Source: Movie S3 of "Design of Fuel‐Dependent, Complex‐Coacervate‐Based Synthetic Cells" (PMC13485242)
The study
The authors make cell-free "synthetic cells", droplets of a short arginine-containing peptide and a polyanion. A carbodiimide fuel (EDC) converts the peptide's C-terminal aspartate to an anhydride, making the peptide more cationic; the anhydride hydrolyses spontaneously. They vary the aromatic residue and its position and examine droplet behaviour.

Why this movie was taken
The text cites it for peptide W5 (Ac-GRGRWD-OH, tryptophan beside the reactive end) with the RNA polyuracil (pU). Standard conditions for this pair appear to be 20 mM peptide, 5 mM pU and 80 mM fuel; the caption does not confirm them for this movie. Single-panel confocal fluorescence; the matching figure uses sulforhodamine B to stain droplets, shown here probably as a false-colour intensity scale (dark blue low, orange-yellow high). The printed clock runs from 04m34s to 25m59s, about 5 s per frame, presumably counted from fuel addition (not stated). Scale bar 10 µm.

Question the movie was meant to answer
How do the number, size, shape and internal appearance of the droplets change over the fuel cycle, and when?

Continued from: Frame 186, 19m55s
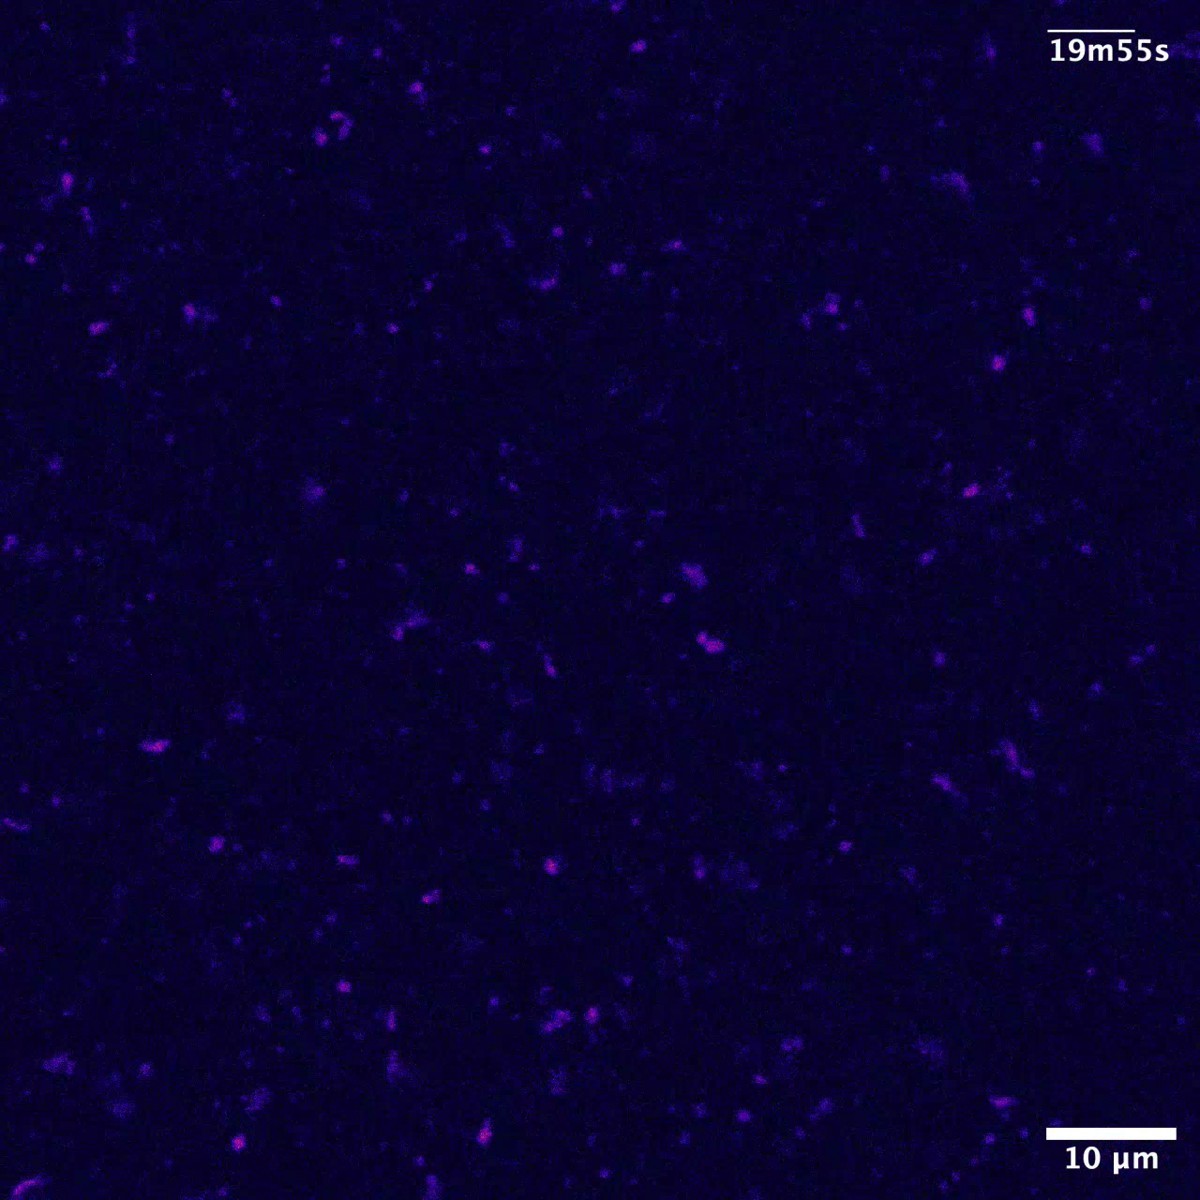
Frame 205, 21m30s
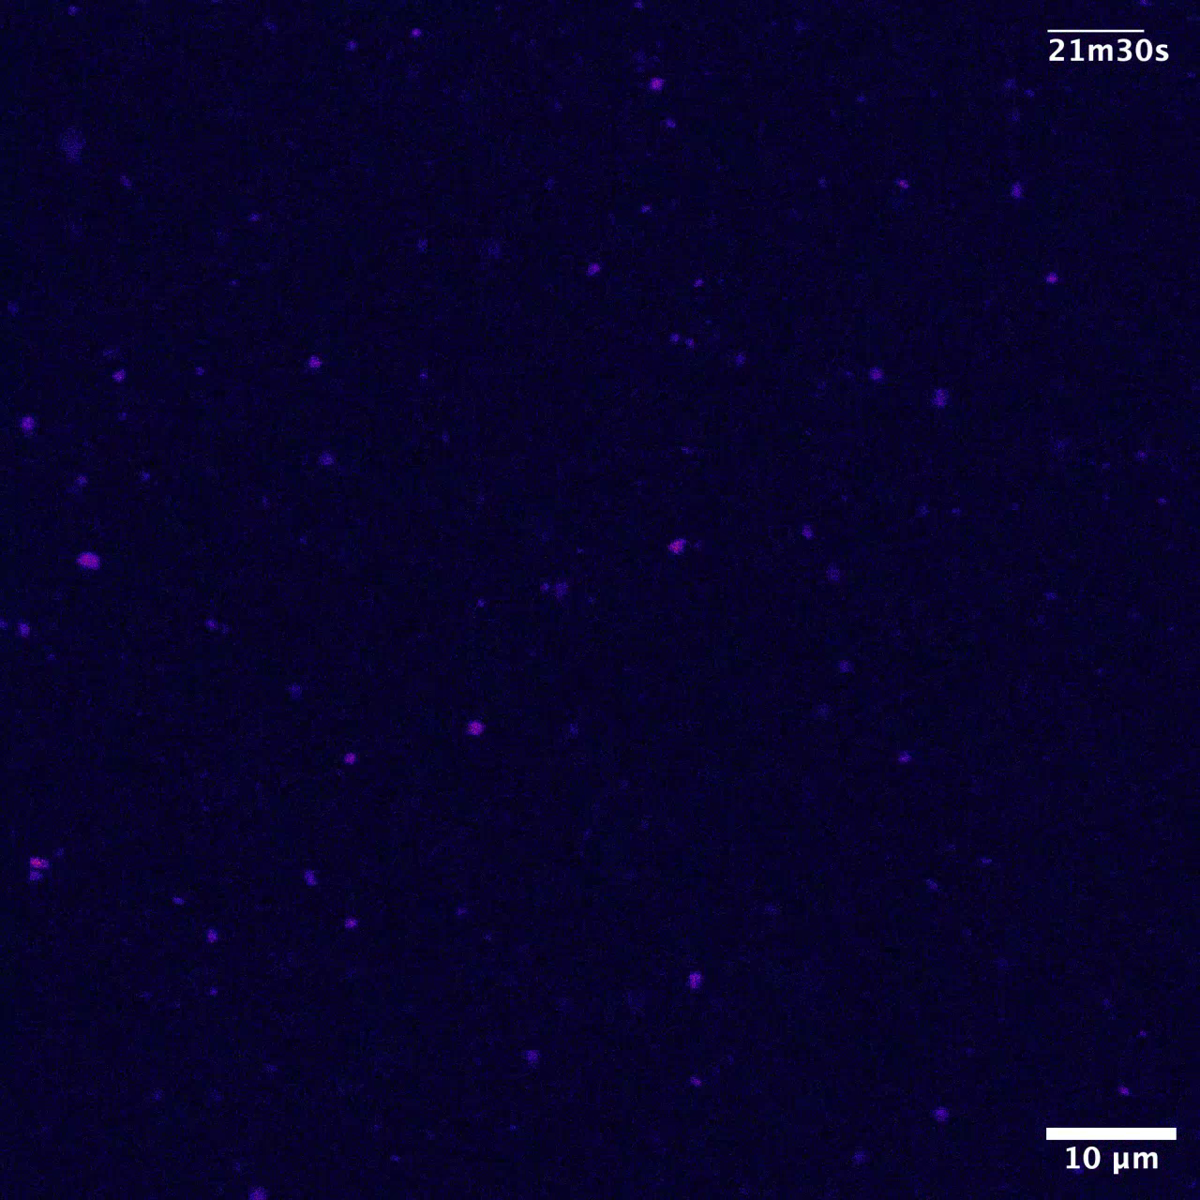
The condensed phase is nearly gone, probably because the remaining anhydride can no longer hold W5 and RNA together. Fragment number falls by about two thirds, and from 20m25s the loss is steady in proportion, halving about every 50 s. Elongated and ragged pieces disappear preferentially. At 21m30s the survivors are mostly compact specks of 1 µm or less, plus one near 1.7 µm at the left.

Thin strips expose the most surface for their volume, so peptide and RNA should escape from them fastest, leaving thicker pieces until last. Some strips may also have contracted into specks, but the fragments move too far between frames to follow individually, and some may drift out of focus.

The typical speck stays as bright as before, and the brightest fade only by about a fifth, so bleaching alone does not explain the loss. A steady halving is what one dissolving population would give; there is no separate slow tail to suggest tryptophan-stabilised aggregates outliving the anhydride, although a few could be hidden among the specks.

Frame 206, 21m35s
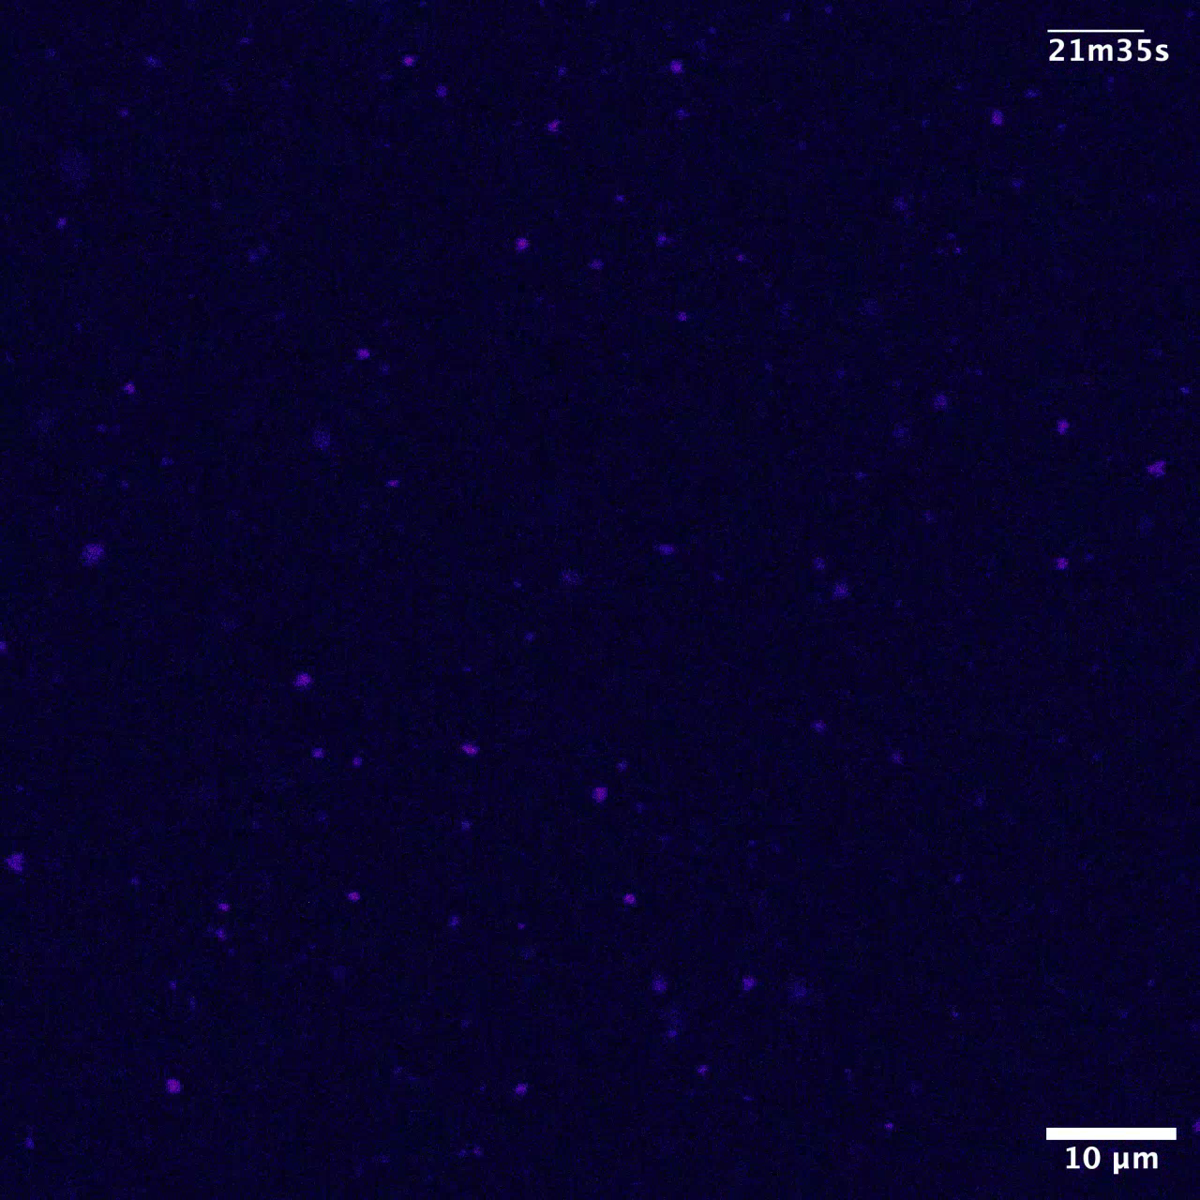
The remnants do not measurably dissolve in these 5 s. Specks of 1 µm or less remain at a similar number and brightness, against an unchanged dilute phase. At the preceding halving time of about 50 s, only some 7% should vanish in this interval, which is less than the scatter from specks entering and leaving focus.

Most specks have changed position and cannot be matched with confidence. Free particles about 1 µm wide in water should diffuse roughly 3 µm in this time, so Brownian motion, perhaps with some drift, can explain the reshuffling and the exchange of specks through the focal plane. The largest left-hand remnant probably stays within about 1 µm of its earlier place, but becomes dimmer and more diffuse. Slight defocus explains this more simply than sudden dissolution, because its outline spreads rather than shrinks.

Specks that vanish between neighbouring frames therefore need not have dissolved. Only a sustained fall in number shows that hydrolysis is still removing coacervate, and this interval is too short to tell residual coacervate from longer-lived aggregates.

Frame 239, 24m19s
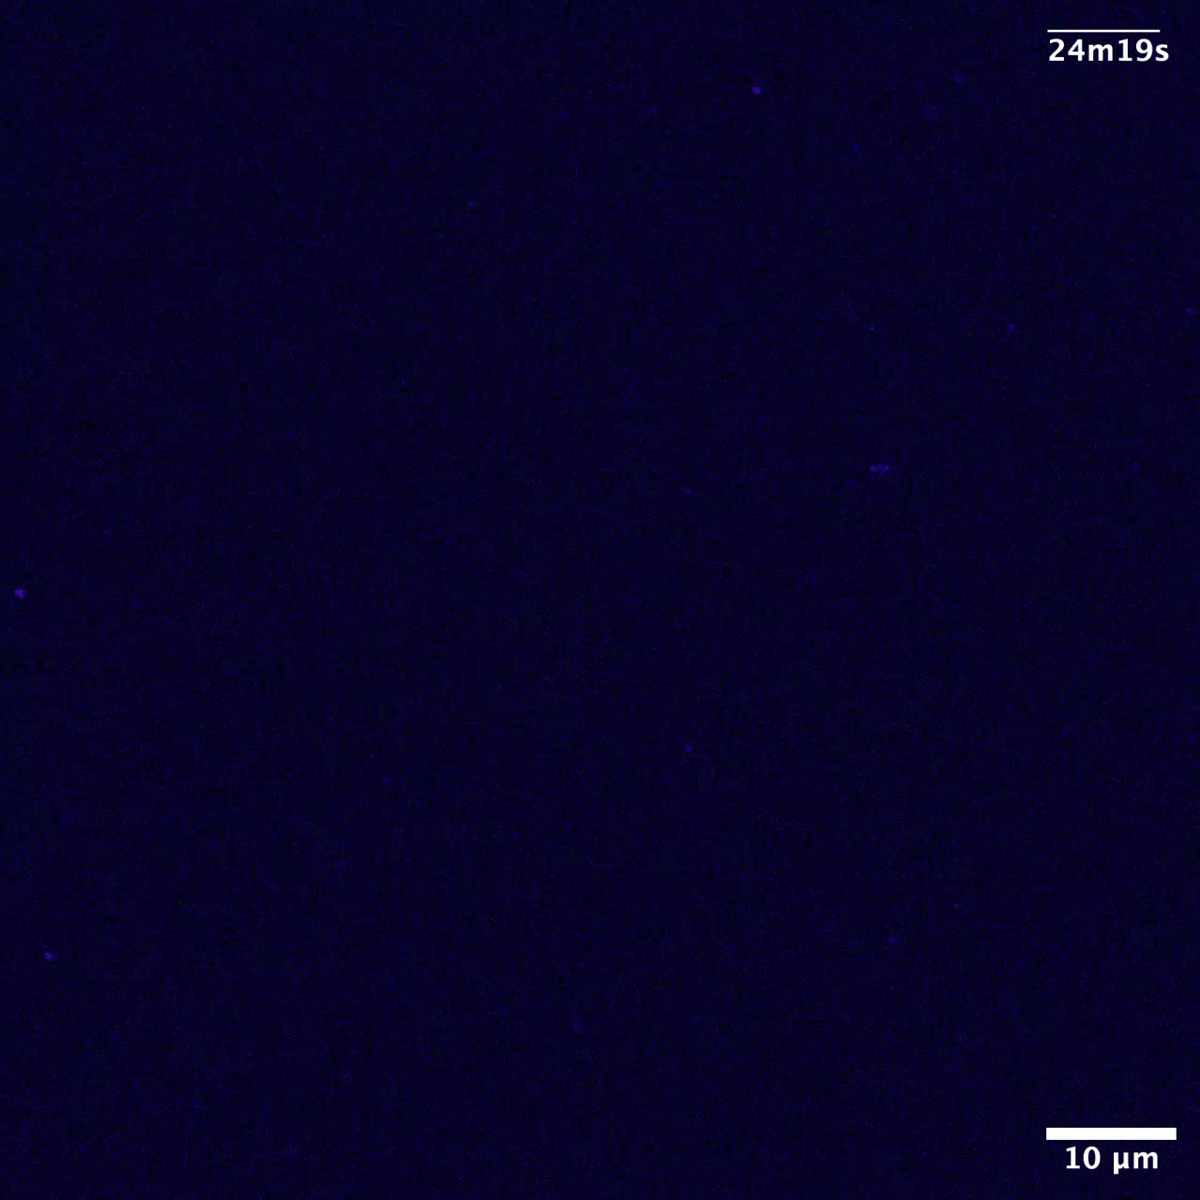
The system completes almost all of its return to dissolved peptide and RNA, probably because anhydride has fallen too low to hold even the last fragments together. Of the specks present at 21m35s, about two thirds remain at 22m00s, fewer than half at 22m30s, and a third at 22m59s, about a dozen of them bright. At 24m19s only about a dozen faint ones and a few brighter ones are left, mostly well under 1 µm. This is the sustained fall that the preceding 5 s could not show, and it continues at much the same halving time of about 50 s. Diffusion should exchange specks through the focal plane in both directions, so dissolution explains the loss better, though some may drift away.

The large left-hand remnant is probably the one that is sharp and bright again at 22m00s and 22m30s, which supports defocus as the cause of its earlier dimming. A smaller, dimmer speck lies near its place at 22m59s, and none is evident there at 23m24s, consistent with late erosion.

Long-lived tryptophan aggregates therefore now look unlikely for most specks, though the few survivors could still be such aggregates. The dilute phase hardly changes, as expected if these last scraps hold very little of the dye.

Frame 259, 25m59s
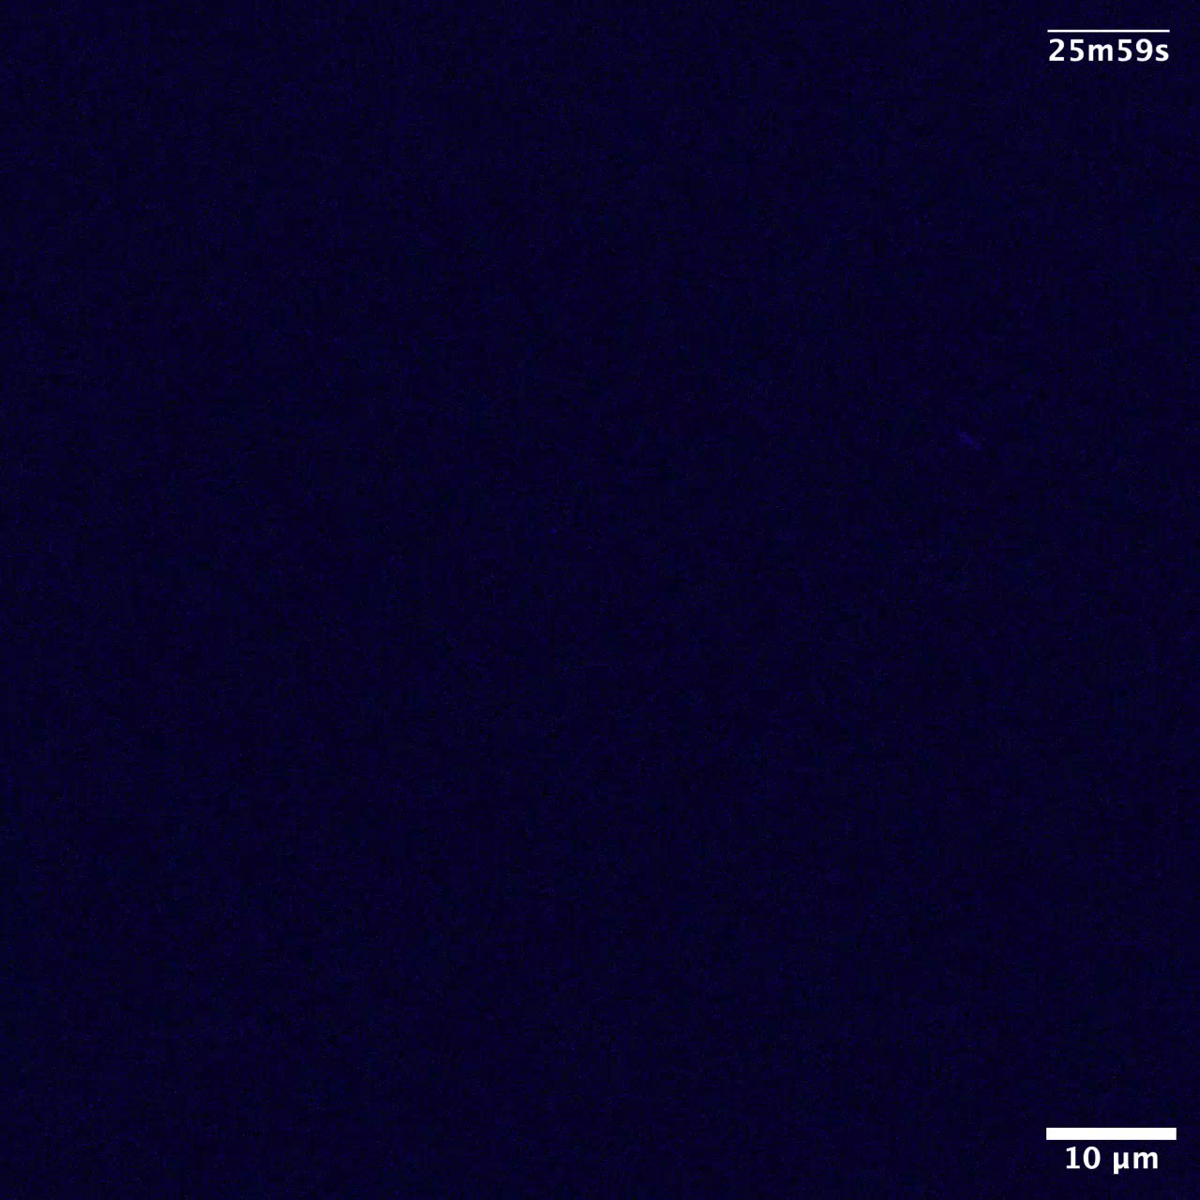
The system finishes its return to dissolved peptide and RNA, leaving essentially no condensed phase in this plane. About a dozen faint specks remain at 24m19s, one or two at 24m54s and almost none by 25m09s; afterwards only an occasional dim particle appears. The last, a diffuse patch about 1.5 µm long at 25m59s, may be the one seen nearby at 25m44s, since ordinary diffusion could cover that distance.

This near-complete loss argues further against abundant tryptophan aggregates outliving the anhydride, although that patch could be a rare aggregate, a last coacervate scrap or a contaminant. Material outside the focal plane also remains possible. With no droplets left to blur into it, the dilute phase is still clearly brighter than it was between the first droplets. If the display scale is constant, dye once concentrated in coacervate is now spread through the solution, so dissolution rather than bleaching or drift alone ends the cycle.

Over the whole cycle, fusion dominates until about 8 min, vacuoles spread from about 10 min, capsules burst or open from about 12.5 to 17 min, and fragments dissolve by about 25 min. The spent anhydride probably explains this ending, but the movie does not measure the chemistry, nor test whether fresh EDC would rebuild the droplets.

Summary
EDC converts W5's terminal aspartate into an anhydride, leaving a more cationic peptide that bridges polyuracil into liquid coacervate. Water reverses this, so the droplets need fuel to persist. From 04m34s to about 8 min, droplets fuse and round up within seconds, and the largest grow from about 6 to over 7 µm. By 09m52s, many small droplets have joined them, fusion has become rarer and the first vacuoles appear, probably as hydrolysis overtakes activation. Vacuoles spread by 10m47s and swell large droplets into foam-like, thin-walled capsules by 11m42s. From about 12m30s capsules lose lumens one at a time or collapse; by about 15 min many spheres have contracted within seconds into smaller, brighter rings, which become cups and crescents by about 17 min. These fragment by 19m55s, the specks then halve about every 50 s, and almost nothing remains after 25m09s. Decay therefore proceeds mainly by hollowing and rupture, without clear shrinkage of large droplets beforehand. The dilute phase ends clearly brighter than it began, so released dye is visible in solution. A related fuelled peptide–polyuracil system follows the same course of fusion, vacuoles, swelling and fragments (PMC7560875). The chemistry itself is inferred, because the movie reports only dye.

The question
Droplets first become fewer and larger while staying round and uniform (04m34s, 07m58s), although the area they cover in this plane rises from about 20 to 35%. Number then roughly doubles by 09m52s, mainly through small droplets. Large ones vacuolate first, from about 10 min, and swell into single- or multi-lumen capsules (11m42s). These burst, contract or open between about 12.5 and 17 min, leaving crescents, then fragments and specks (21m30s), with essentially none at 25m59s.

The movie answers clearly for the order and timing of shape and interior changes. It answers only partly for number and size, because one plane cannot separate settling from continued uptake or new condensation, or drift from dissolution of single pieces. Droplet dye dims steadily from the start, so dimming does not time the switch to decay. Assembly before 04m34s is not shown.

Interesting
First, small droplets accumulate after about 8 min while close neighbours stop fusing. Lost anhydride may leave negatively charged, RNA-rich surfaces that repel. I am fairly sure fusion slows, but unsure why. Time-resolved zeta potential, varied salt and z-stacks would test charge and separate settling from nucleation.

Second, vacuoles start in large droplets, and capsules swell before opening. Slow exchange of deactivated for active peptide could set the size order, as argued for another fuelled coacervate (PMC10582082), and trapped RNA could draw in water osmotically. The order is clear; the mechanism is probable. Size-sorted droplets, labelled RNA and external non-penetrating osmolyte would test it: osmolyte should reduce swelling.

Third, capsules fail compartment by compartment. A partition bulges when its neighbour bursts, so lumens are pressurised, and collapsed shells stay angular for a minute or more before rounding, although early droplets rounded within seconds. Remnants of lost compartments may hold the corners, or walls may become viscous through tryptophan contacts. Collapse is clear, stiffening tentative. Of the paper's two other movies, whose conditions I could not identify, one shows similar cups and the other shells that stay round. Faster imaging would follow single ruptures; FRAP of labelled peptide or RNA, and peptides with the aromatic residue replaced or moved, would test stiffening.

